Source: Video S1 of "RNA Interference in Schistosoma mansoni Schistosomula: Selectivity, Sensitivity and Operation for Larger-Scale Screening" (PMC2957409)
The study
The authors work out conditions for RNA interference in schistosomula of the parasitic flatworm Schistosoma mansoni. These are larvae made in the laboratory by mechanically shearing the tails from infective cercariae. The conditions tested include culture medium, dsRNA delivery, dose and duration.

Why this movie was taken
It belongs to a comparison of seven defined culture media, done before the RNAi experiments, with one movie per medium. Here the medium is Basch Medium 169 with 5% FBS, penicillin and streptomycin. Groups of 200-300 schistosomula were kept in wells of a 96-well plate at 37°C and 5% CO2, without dsRNA, and filmed on day 7. It is a single-panel, transmitted-light time-lapse from an inverted microscope (10x); no fluorescent marker or stain is described, so shading is the worms' own translucency or darkness. The authors scored translucency, shape and motility. The frame interval and total duration are not stated, and the frames show no clock or scale bar.

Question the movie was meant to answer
What do the schistosomula look like, and how do they move, after a week in this medium?

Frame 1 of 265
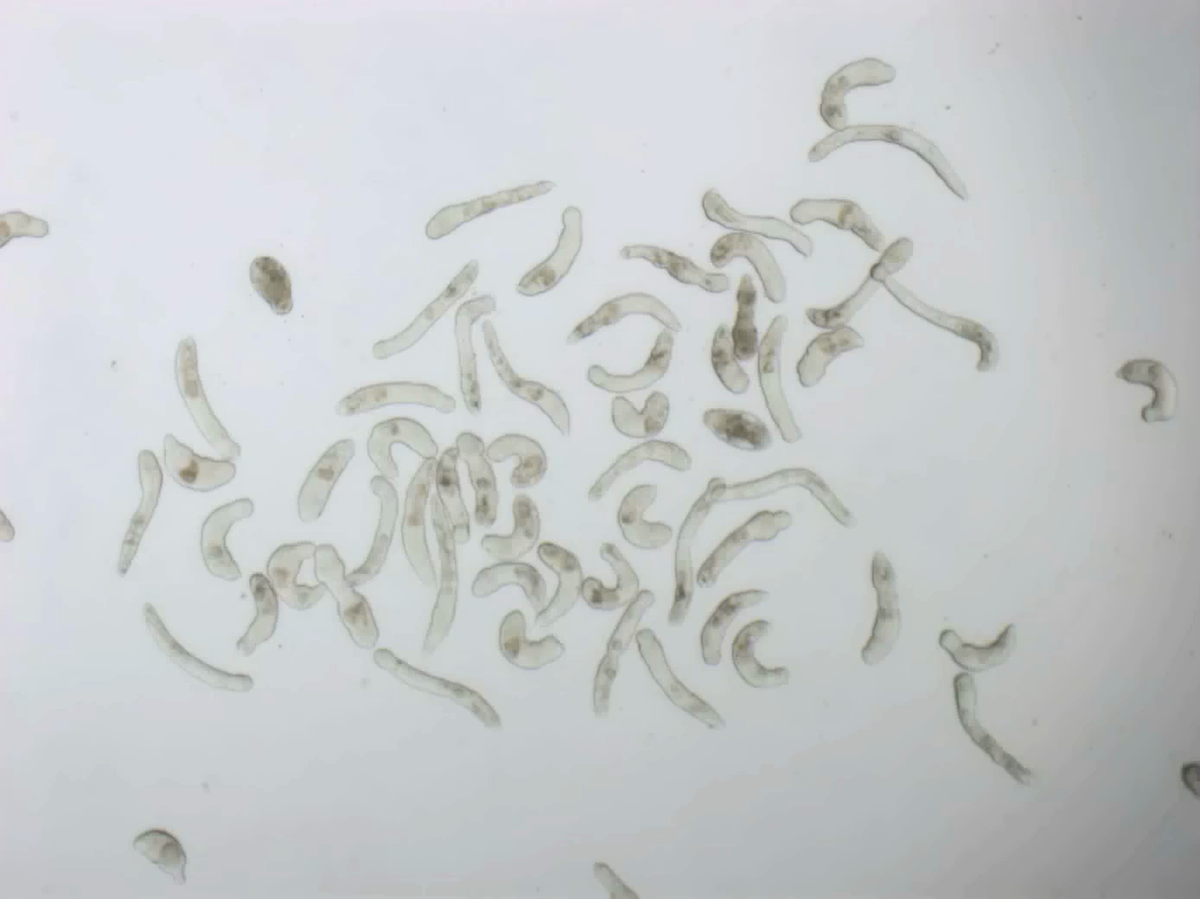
Each schistosomulum is a young blood fluke, a soft-bodied flatworm that has lost its cercarial tail and must now live as a parasite inside a host. A syncytial tegument covers it and takes up nutrients, while beneath lie circular and longitudinal muscle layers driven by a simple nervous system. In flatworms generally, circular contraction lengthens and thins the body, longitudinal contraction shortens it, and one-sided longitudinal contraction bends it. Here there is no dsRNA, so the film tests whether Basch medium with serum keeps the larvae healthy and moving, the baseline any RNAi phenotype would need.

After a week, most larvae look intact: their bodies are translucent with smooth, continuous outlines, which in other cultures marks healthy larvae, while dead ones are heavily granular (PMC6375649). They hold many shapes, from long and slender to short, thick crescents, as expected if individuals are caught at different phases of independent muscle activity, though a single frame cannot prove motion. The darker internal patches, often toward one end, are probably gut or gland material; without a stain their identity is uncertain. A few larvae differ, including two opaque, compact ovals and a dark, constricted body in or near the crowd. These may be dying or dead, and whether they move will help decide. Some larvae die when their tails are sheared off (PMC6375649), so the medium need not be the cause.

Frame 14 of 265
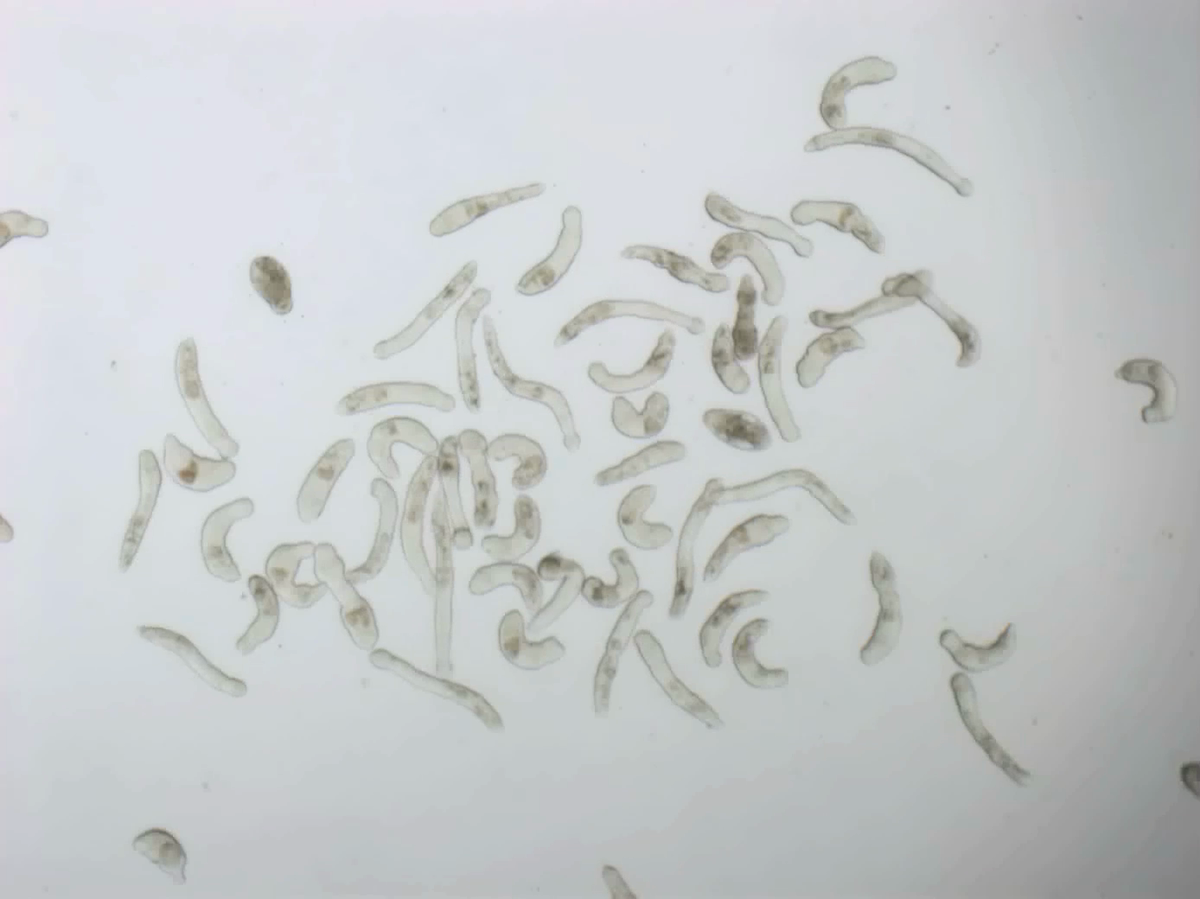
The schistosomula are alive and driving their own muscles, each on its own schedule. The arched larva near the constricted dark body lengthens steadily and flattens, one end reaching outward, as expected if its circular muscles squeeze while the longitudinal ones relax. Another larva below it loses its curve and becomes nearly straight, probably as tension evens out between its two sides. In the crowded cluster, one slender worm stretches further while a nearby larva folds and thickens at its darker end. Where two larvae cross, their overlapping ends swing and shorten.

Neighbours act differently at the same time, and many barely change, so drift of the medium cannot explain this; local neuromuscular control can. Bodies mostly reshape in place, with little net travel, perhaps because a smooth well offers little grip.

The two opaque ovals and the constricted body keep their shape and position, which fits dying or dead larvae, but this interval is too short to exclude slow or occasional movement.

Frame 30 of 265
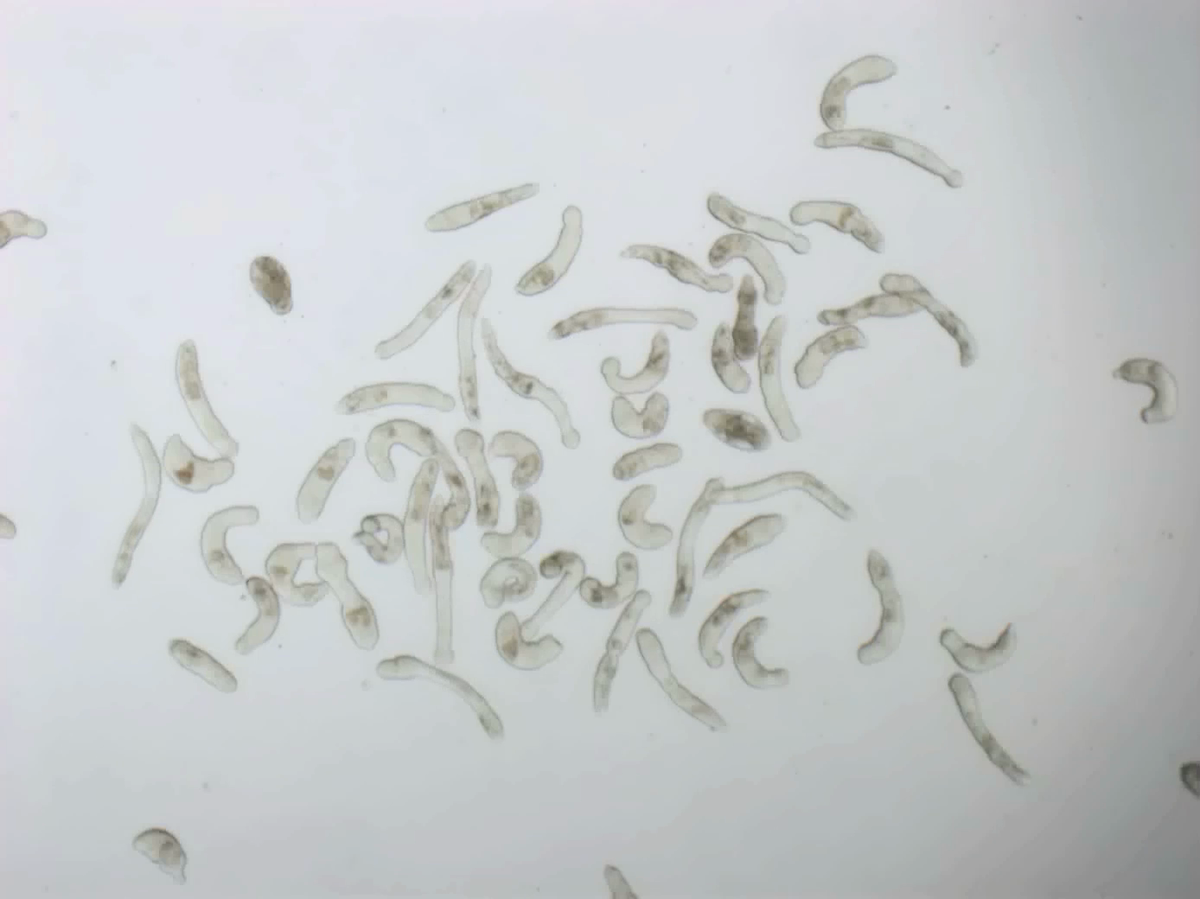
The larvae now show the main movements of a muscular body without a skeleton: shortening, lengthening and one-sided bending. The isolated larva at the lower left edge of the group shortens to well under its former length and becomes stouter, as expected when longitudinal muscle contracts around nearly incompressible tissue. It then stays short, so the contraction is held. Late in the interval, a larva at the group's left margin and a slender one at the top of the cluster do the reverse, thinning and stretching quickly, probably through circular contraction.

Two larvae bend further than any so far. One beside the central bundle curls from a gentle arc into a tight coil, and another nearby closes into a ring soon after, probably as longitudinal fibres shorten along one flank. Such flexibility argues for working muscle and pliant tissue after a week in this medium, although coiling alone cannot distinguish normal exploration from irritation.

The opaque ovals and constricted body remain still, strengthening the case that they are dead or dying.

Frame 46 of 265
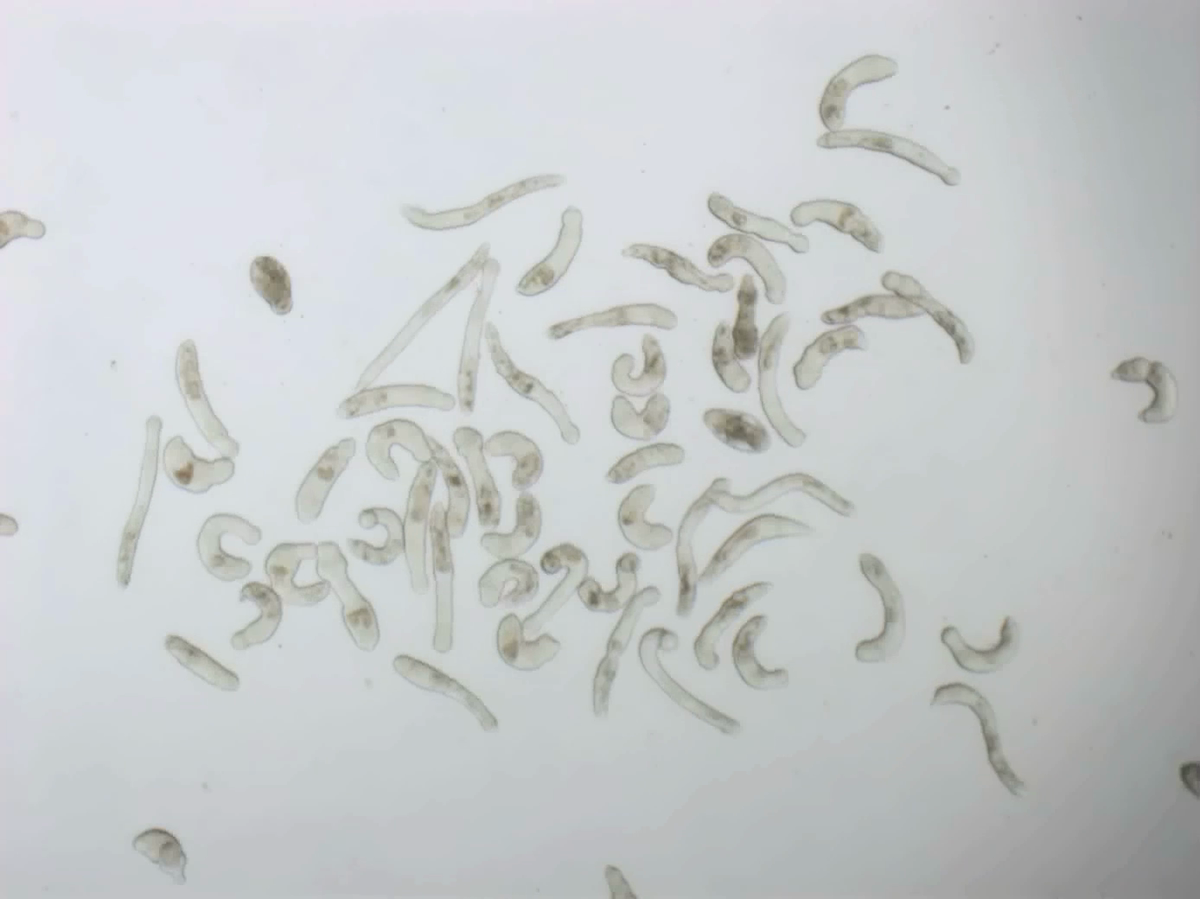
Several larvae are now in the lengthening phase, which shows that their bodies can be extended as well as shortened. At the top of the group, a slender worm stretches gradually, then faster late in the interval, growing by about half until its thin tip reaches a neighbour. Its pale half lengthens by roughly two-thirds; the dark-patched half lengthens by less than a third and pushes the opposite way. The larva just above it and a stout one below two worms lying end to end also lengthen and taper. Circular muscle is probably squeezing parts of each body. The uppermost larva of the group advances both ends around a nearly stationary middle, which suggests neither end is anchored and would explain stretching without travel.

The ring-shaped larva opens into a C, and the tight coil loosens. Their curling was therefore reversible rather than a fixed contracture, which supports working muscle. Elsewhere, two larvae hook only one end, so bending can be confined to part of the body.

The opaque ovals and constricted body still do not move.

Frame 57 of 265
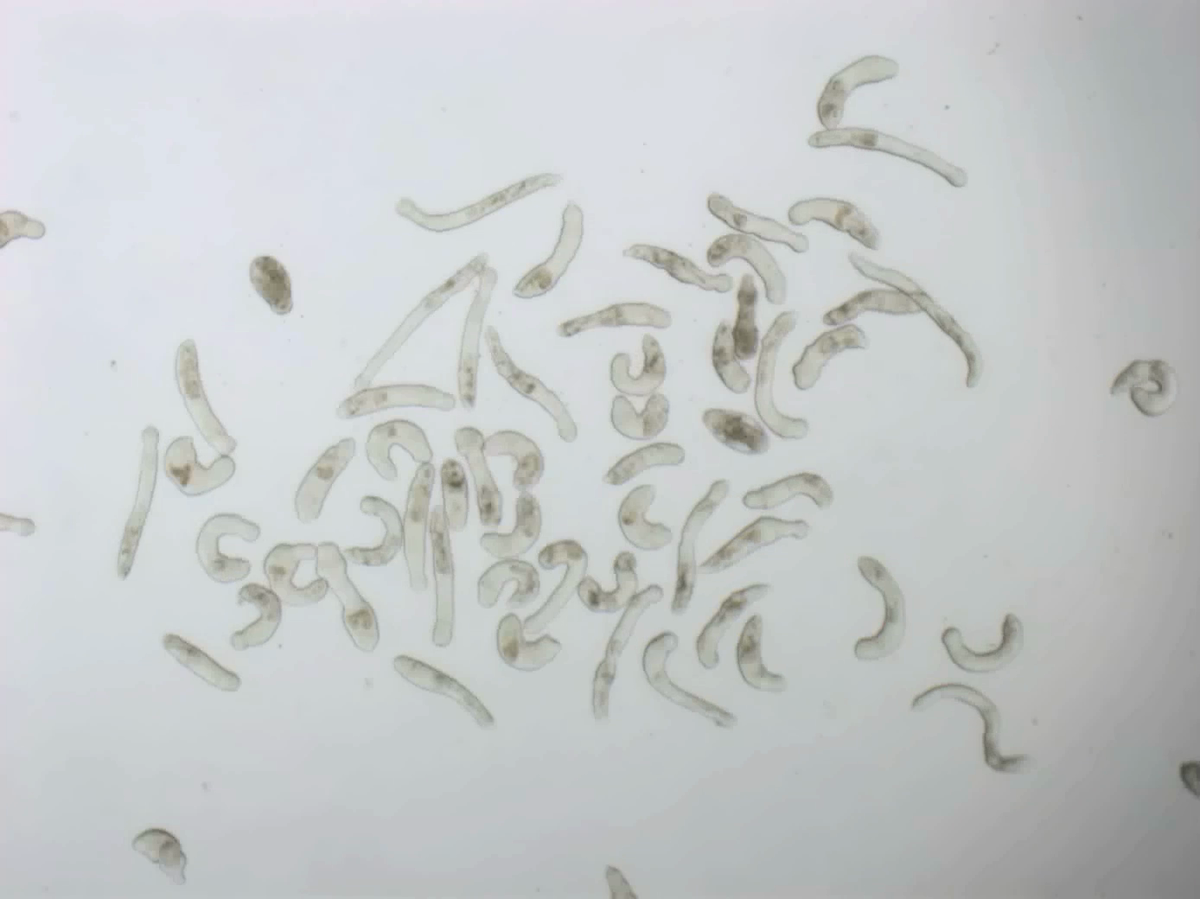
One of two larvae lying end to end now contracts strongly. The right-hand one first hooks its free end, then pulls away from its partner and draws into a short, stout arc. Most of the shortening comes early, probably as longitudinal muscle contracts first along one flank and then more fully, while the partner stays slender and nearly still. In the central bundle, a curved larva also shortens, and its dark contents crowd into a denser patch, so darkness in a living worm can partly reflect contraction.

Meanwhile, one of the crossing larvae thins and extends at both ends past its neighbour, as expected from circular contraction. The isolated larva at the far right curls into a coil, while the coil beside the central bundle opens further. Opposite phases therefore still run side by side.

The opaque ovals and constricted body remain motionless.

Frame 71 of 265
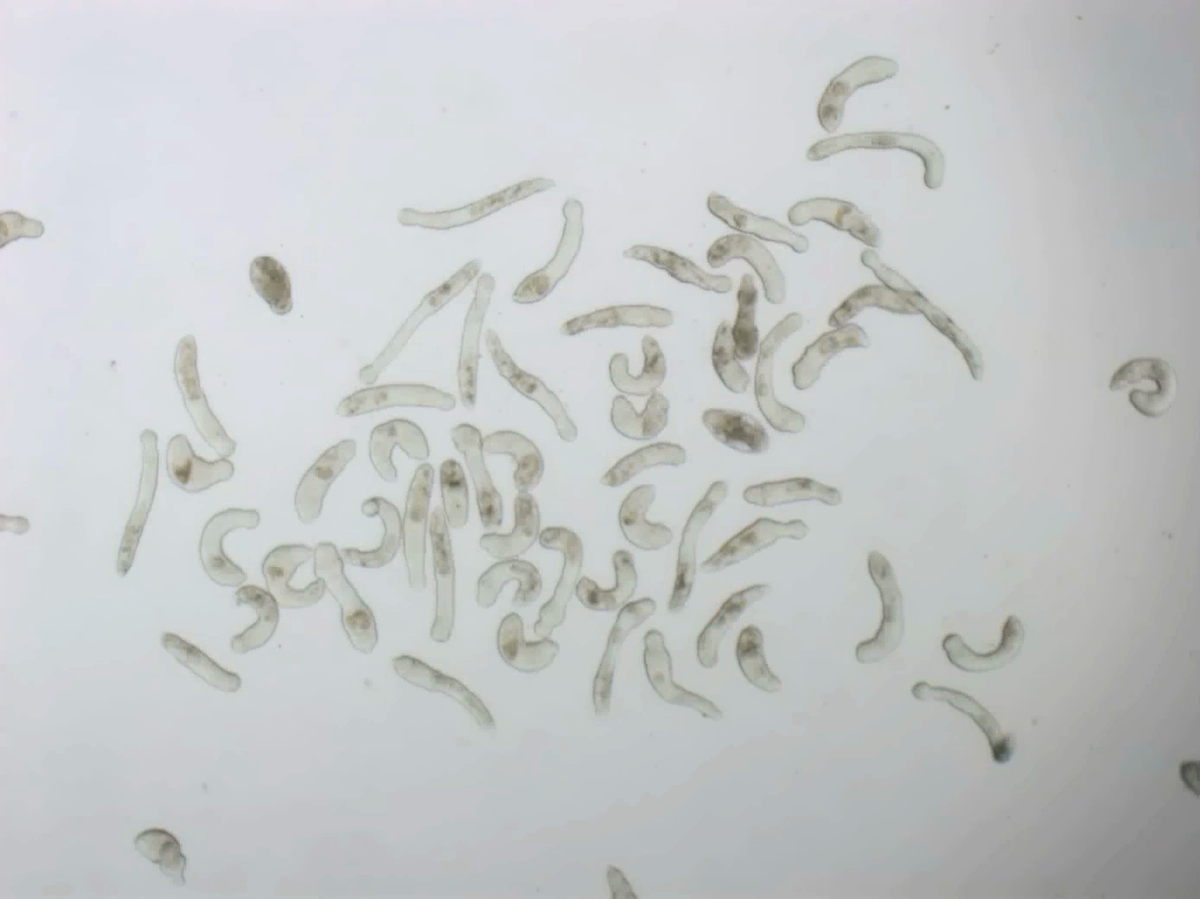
Several schistosomula now begin to reverse earlier stretching, which shows that both muscle sets are working. The slender worm at the top of the group pulls back the thin tip it had sent to a neighbour and shortens by about a tenth. Its dark-patched half shortens and thickens most, and the two dark patches draw closer together, while the pale half stays long and thin and only its tip rounds into a knob. Longitudinal contraction therefore probably starts in the dark-patched half rather than in the part that had extended most. The thin crossing larva also pulls its upper tip back and becomes stouter.

Bending reverses as well. The hooked larva right of the central bundle straightens, probably as the flexed flank relaxes, and a C-shaped one at the left margin opens further. Near the top right, a nearly straight worm does the opposite, hooking its free end late in the interval.

The S-shaped larva at the lower right straightens most of its body while its kinked end gathers into a compact dark knob. Local contraction or folding, or tilting out of the focal plane, could explain this darkening; damage need not be involved. The opaque ovals and constricted body still do not move.

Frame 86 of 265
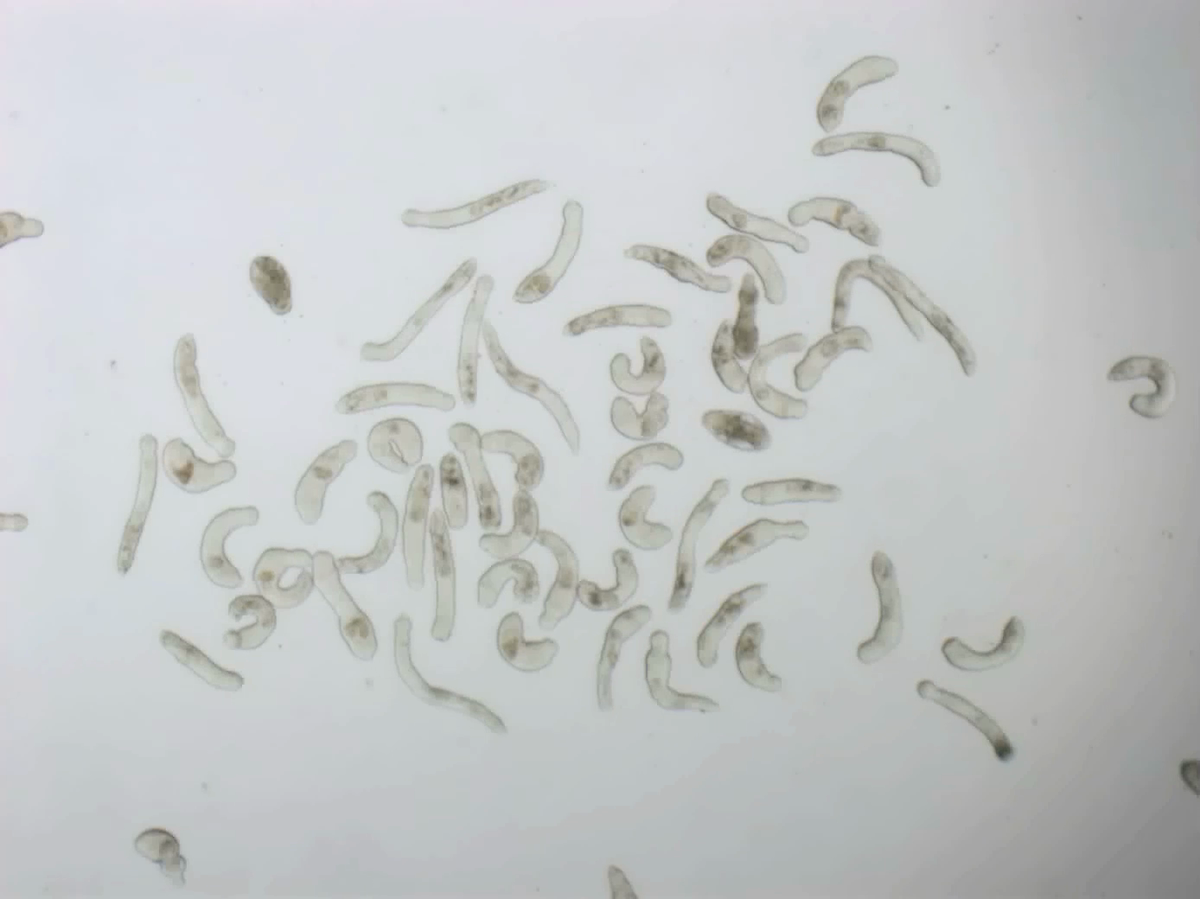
The larvae continue to alternate between exploratory stretching and strong bending, and individuals can combine the two. At the lower edge of the group, a gently curved worm turns one end up toward the bundle, away from its old line, and becomes a long, thin L. Circular squeezing probably extends it while longitudinal fibres on one flank steer the advancing end. A worm above the central bundle also draws its free end into a fine tip, and one of the crossing larvae lengthens into a sharp arch beside its partner. The slender worm at the top of the group does the reverse: its pale half now shortens too, bringing it closer to its earlier length.

Elsewhere, bending dominates. The long larva to the right of the constricted body folds into a C around mid-interval, and a C-shaped worm just left of the bundle closes into a tight ring late on. The coil below it relaxes into an open arc, and the far-right coil also opens, again showing that these postures are reversible.

The lower-right larva's dark knob becomes less bulbous as its body thickens, which favours folding or tilting over fixed damage. The opaque ovals and constricted body remain still.

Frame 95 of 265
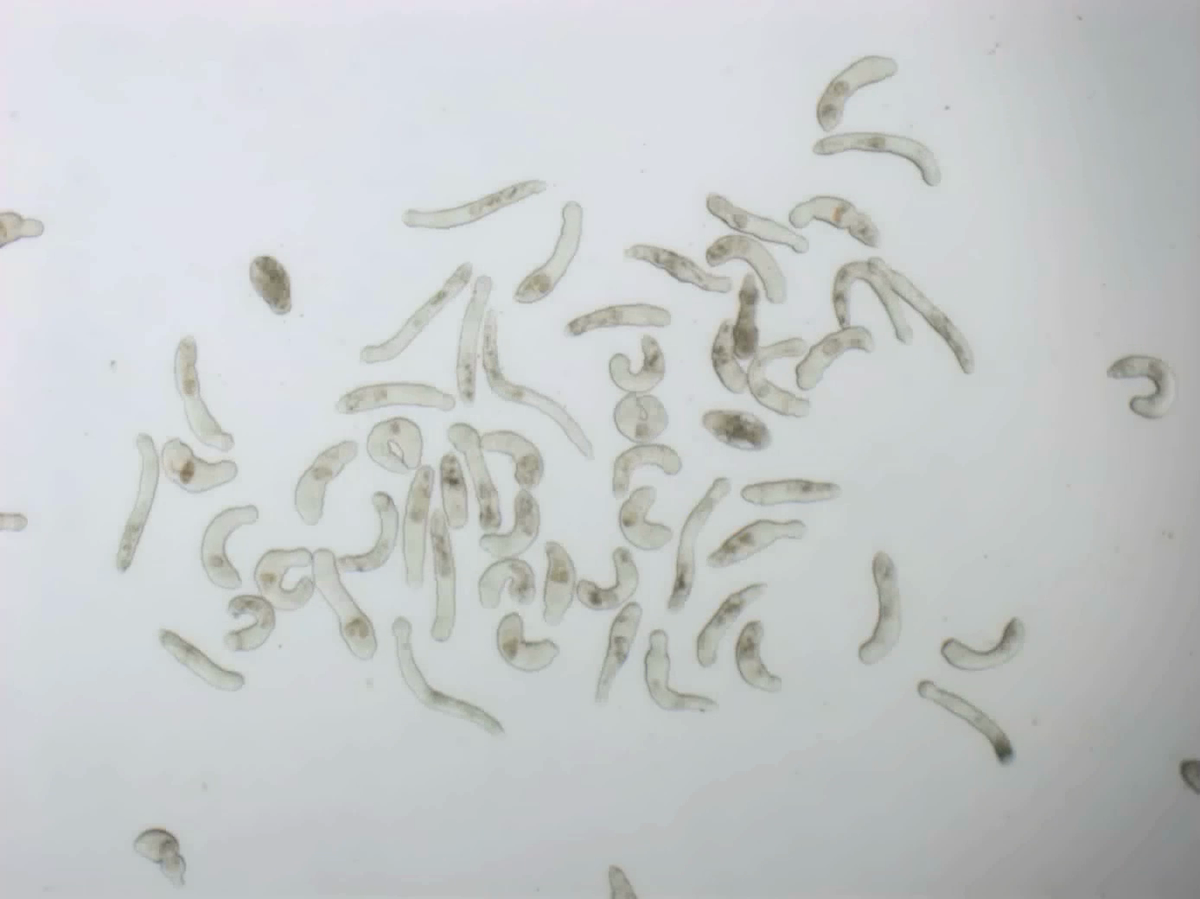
The larvae continue to switch muscle programmes individually, with the strongest response in the worm on the right side of the central bundle. It draws in steadily from a long arc to a short, stout, nearly straight body, losing about a fifth of its length. Its darker contents form a clearer central patch, as expected if longitudinal muscle contracts along both flanks and crowds the tissue. The sharply arched crossing larva also thickens its fine free arm and pulls it back slightly, reversing its recent extension.

Other worms extend or bend. The slender larva above the bundle reaches further at both ends and gains a sharper kink, suggesting circular squeezing combined with local one-sided contraction. In the column right of the bundle, a C-shaped larva closes into an almost complete disc, while the one below it flexes its left end downward.

Many neighbours change little, which could reflect pauses or held contraction rather than poor health. The opaque ovals and constricted body remain still, so they continue to look non-viable.

